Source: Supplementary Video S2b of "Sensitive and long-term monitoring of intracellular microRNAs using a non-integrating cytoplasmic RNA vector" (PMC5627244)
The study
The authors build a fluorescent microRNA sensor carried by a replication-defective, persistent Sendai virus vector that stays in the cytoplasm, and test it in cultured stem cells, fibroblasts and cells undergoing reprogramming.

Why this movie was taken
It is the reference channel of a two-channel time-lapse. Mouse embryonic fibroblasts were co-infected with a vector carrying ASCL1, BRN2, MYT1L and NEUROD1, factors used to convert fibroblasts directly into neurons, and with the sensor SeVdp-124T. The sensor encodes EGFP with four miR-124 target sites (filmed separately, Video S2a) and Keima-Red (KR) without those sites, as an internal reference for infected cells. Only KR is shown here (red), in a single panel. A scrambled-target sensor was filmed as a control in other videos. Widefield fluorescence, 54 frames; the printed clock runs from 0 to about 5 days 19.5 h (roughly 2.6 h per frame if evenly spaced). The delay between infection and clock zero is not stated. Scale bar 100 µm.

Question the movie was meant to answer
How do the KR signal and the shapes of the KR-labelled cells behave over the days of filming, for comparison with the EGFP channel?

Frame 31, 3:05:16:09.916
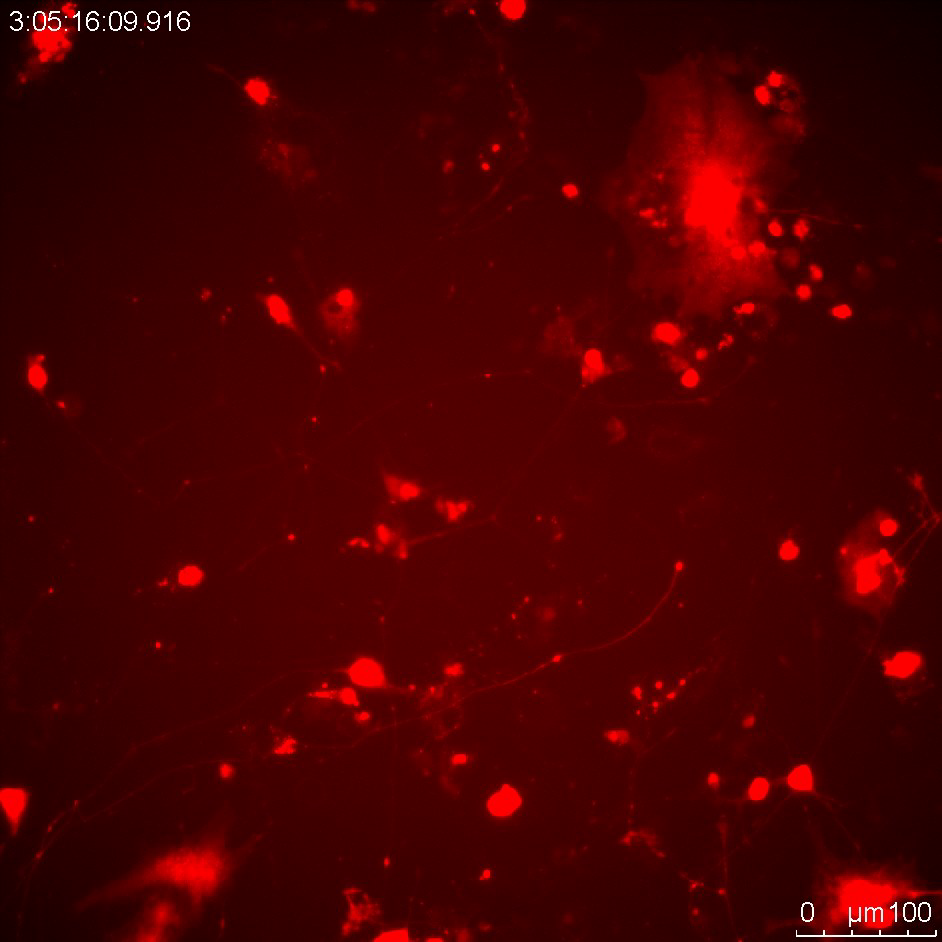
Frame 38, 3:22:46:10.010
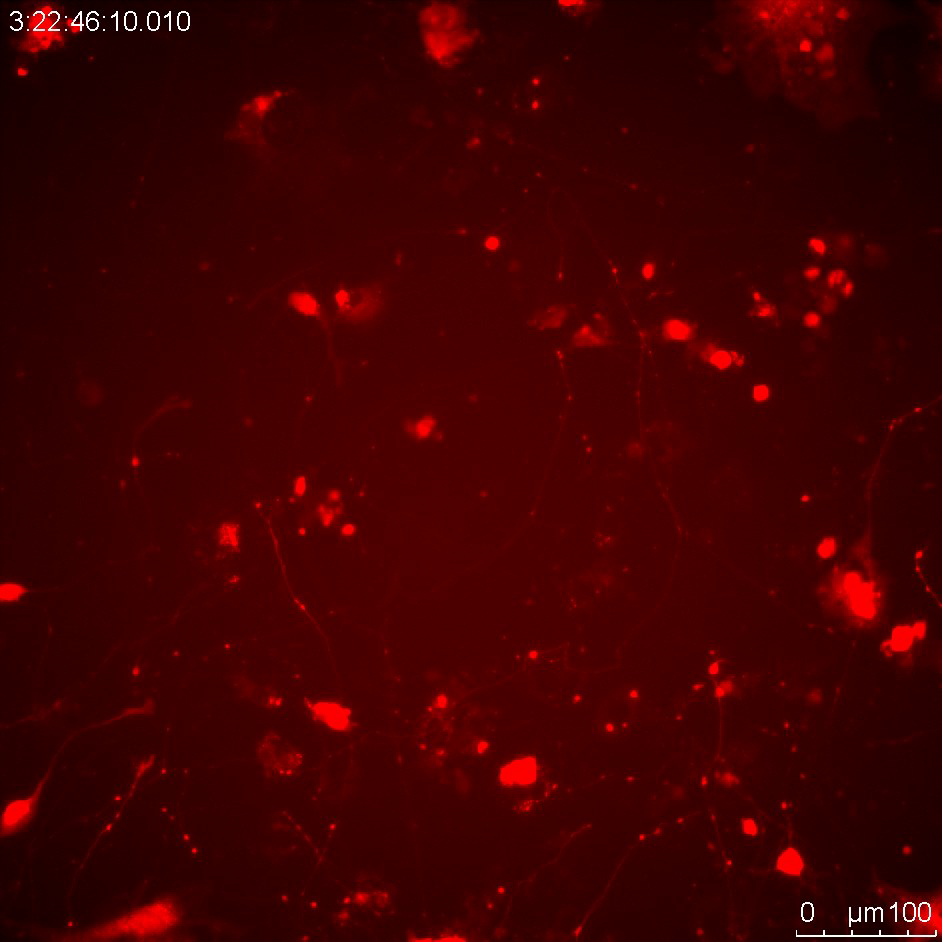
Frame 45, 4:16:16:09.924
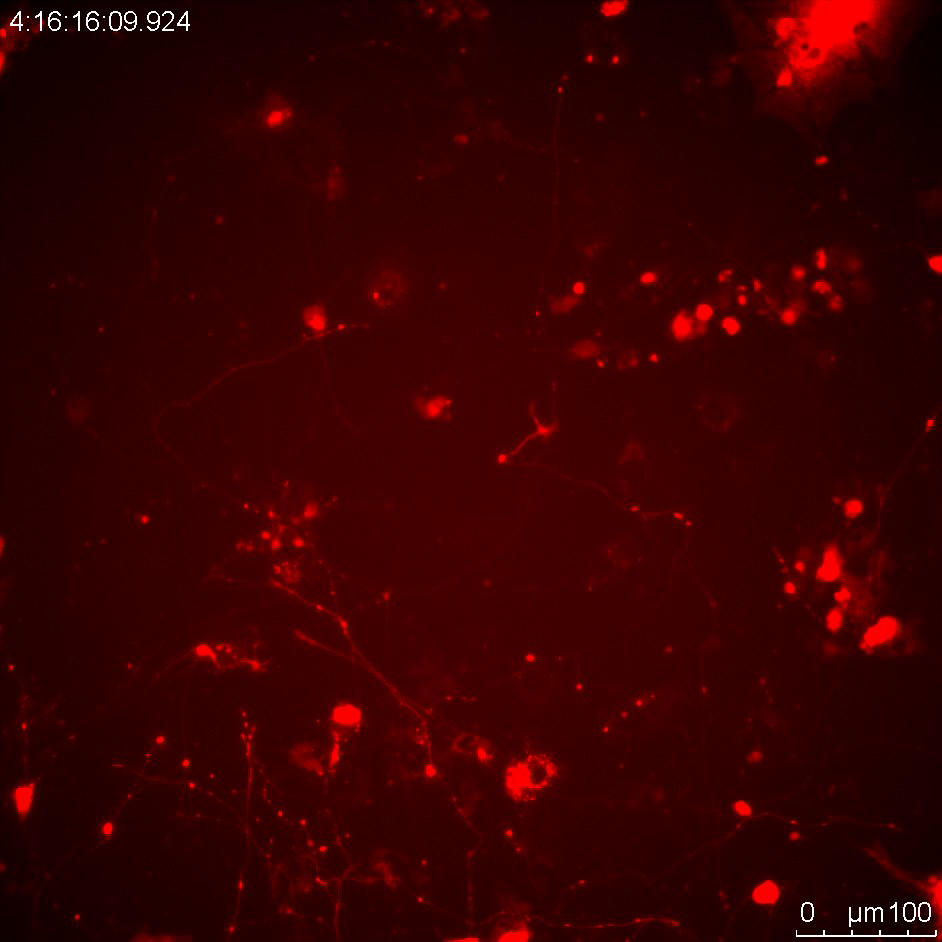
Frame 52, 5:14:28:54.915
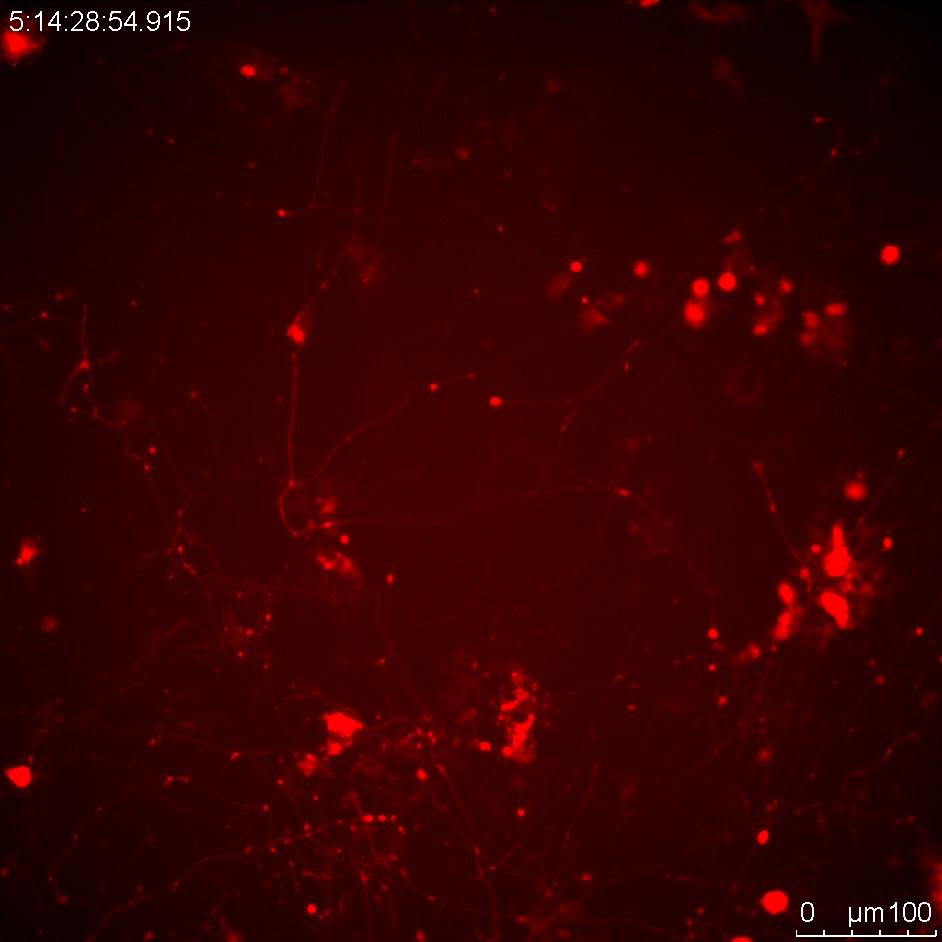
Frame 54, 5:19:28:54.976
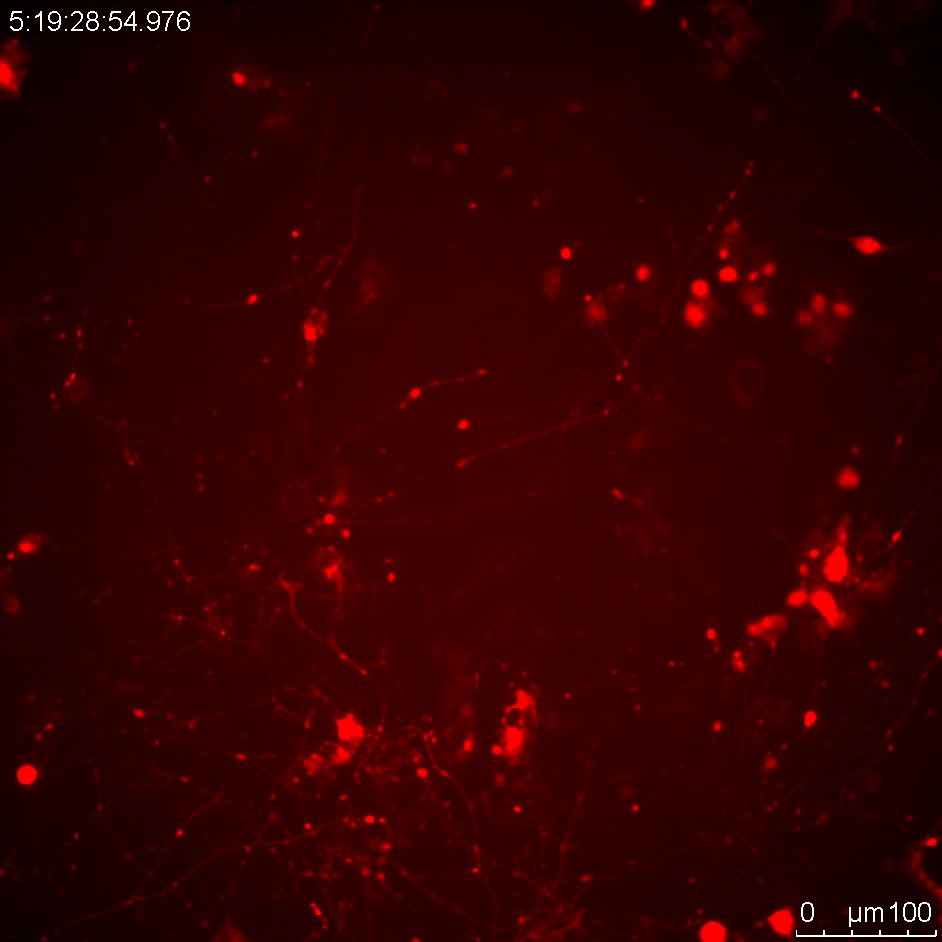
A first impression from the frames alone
Faint ring with a dark centre persists and crawls slowly: a hidden KR-poor flat cell. Seen: a faint annulus about 30 µm across with a dark middle recurs in the close-ups from frame 41 to 54. It shifts only about 50 µm over about 37 h, while neurites pass nearby. Similar dim rings can be glimpsed from frame 31, but continuity with this one is uncertain. The notes treat the remaining KR as small bodies and neurites and do not mention it. Inference: this could be a flat cell with little KR around an unlabelled nucleus, a weakly infected cell, or an uninfected cell holding KR in perinuclear lysosomes after engulfing debris. Such cells may form an unseen carpet that guides neurites and supports somata. A defocused body is an alternative, but sharp neighbours and slow directed drift argue somewhat against it.

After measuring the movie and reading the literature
Faint red rings lack the matching green
In mouse fibroblast cultures being turned into neurons, faint red rings around dark, nucleus-sized holes last for days, and in the unsilenced control culture all six rings sampled carry far less green than flat cells actively making both colours, so the red may be old protein held in the cell; this was not tested directly.

The tests that would settle this (nuclear and lysosomal stains, viral RNA, a Keima excitation ratio) cannot be run on these movies, and no engulfment event was caught.

The ring itself is real. In frames 41-54 an annulus about 20 µm between crests and 30 µm outside surrounds a darker middle, and by eye it goes back to frame 30. It moves about 49 µm, nearly all before frame 48, then almost stops; the field drifts under a pixel per step. Neurites beside it are sharp and it changes shape, so a defocused speck is unlikely. It looks like a cell with material around its nucleus.

Why is it red? The sensor genome carries KR and EGFP together. In the scrambled control EGFP is not silenced by miR-124, so a weakly infected cell should be green in proportion. Rings of the same form occur there. In 6 of 6 distinct control rings EGFP is below KR-matched points elsewhere. Flat expressing cells in that movie have EGFP/KR of 0.84-1.08; the rings have 0.03-0.22. That speaks against plain weak infection.

Several measurements go the other way. The rings are not free of green: 8 of 9 control samples of those 6 rings exceed at least 99% of blank placements. Up to 27% of other KR-matched points are equally poor in green, so the state is shared with debris or other structures. In the main movie 1 of 5 rings is not low in EGFP, and suppression there makes that movie uninformative.

Retained Keima is the best reading. Keima resists acid proteolysis, eGFP is quenched in acid phagosomes while a resistant red protein stays, and fibroblasts engulf dying cells. In one control ring a KR-bright, weakly green clump resolves into a moving ring; the main ring emerges beside a granular KR body, across an interruption with a field jump. Self-digestion, EGFP lost faster than KR, an impaired vector and autofluorescence remain open. I put retained KR at about 65% and engulfed origin at about 40%. The carpet that guides neurites has no support here.

The paper does not mention these rings. Its Fig. 2d shows uncommented small red-only bodies in the control too, and Fig. 2c many nuclei outside MAP2-positive cells. The nearest opened work is epHero. What is left as new is modest: six KR-positive, EGFP-low rings in one scrambled-control field, a caution for reading low EGFP/KR as microRNA activity.

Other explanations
(1) Weakly infected cell making both proteins: predicts a ratio near the 0.84-1.08 of flat cells in the control; 6 of 6 rings are well below. The weak EGFP in most rings leaves room for a cell with low residual expression plus older KR, or a vector with impaired EGFP, or faster loss of EGFP after expression has fallen. About 20%.
(2) Lysosomal autofluorescence: would fit a granular rim and weak green as well; no uninfected field to exclude it. The merging KR clump in ring B speaks against it in 1 ring only. About 10%.
(3) Defocused body: neighbouring neurites are sharp, the outline is irregular, it changes shape (elongated 30-32, round later) and a two-colour body should give an EGFP annulus too. No z-stack. About 4%.
(4) Compression or scaling: blocks are visible, but do not make a moving annulus in two fields. About 1%.
(5) Unseen carpet guiding neurites and supporting somata: not measured, no support found.

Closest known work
Nearest opened: PMC11024195, epHero, an mCherry-eGFP fusion in dying cells: after engulfment eGFP is quenched in acid phagosomes and protease-resistant red stays. Same: red-kept, green-lost logic. Different: designed probe with professional phagocytes; here an miRNA sensor with separate proteins in fibroblast conversion.
PMC7279612 (opened): Keima acid-stable, resists proteolysis in acidic compartments; includes MEFs; no engulfment.
PMC3344932 (opened): human primary fibroblasts engulf apoptotic cells (12-15%); dye labelled.
PMC6796833 (opened): NIH3T3 cells engulf dying peers; no dual reporter.
PMC9385206 (abstract only): GFP degraded, RFP accumulates in lysosomes.
PMC5627244 (source, opened): not mentioned.
Left as new: only the occurrence of KR-positive, EGFP-low rings in this sensor's scrambled control (6 rings, one field), and the caution it suggests. No such report found in 9 title/abstract searches at most, which is a limited search.

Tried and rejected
Checks failed on import and were rerun as 14, 15. Automatic ring counts (0-6 hits per frame) include many debris clusters and early glare hides dim rings, so no time course is claimed. My earlier draft counted nine control and seven main samples as rings; they are 6 and 5 distinct rings. It also called rings EGFP-negative; a check shows weak EGFP above blank in 8 of 9 control samples, so they are EGFP-low. Some of that may come from attached or overlying green bodies (e.g. ring A, frame 42), not separated. Rings were picked by template and eye, so selection is not blind. Neurite guidance was not measured.

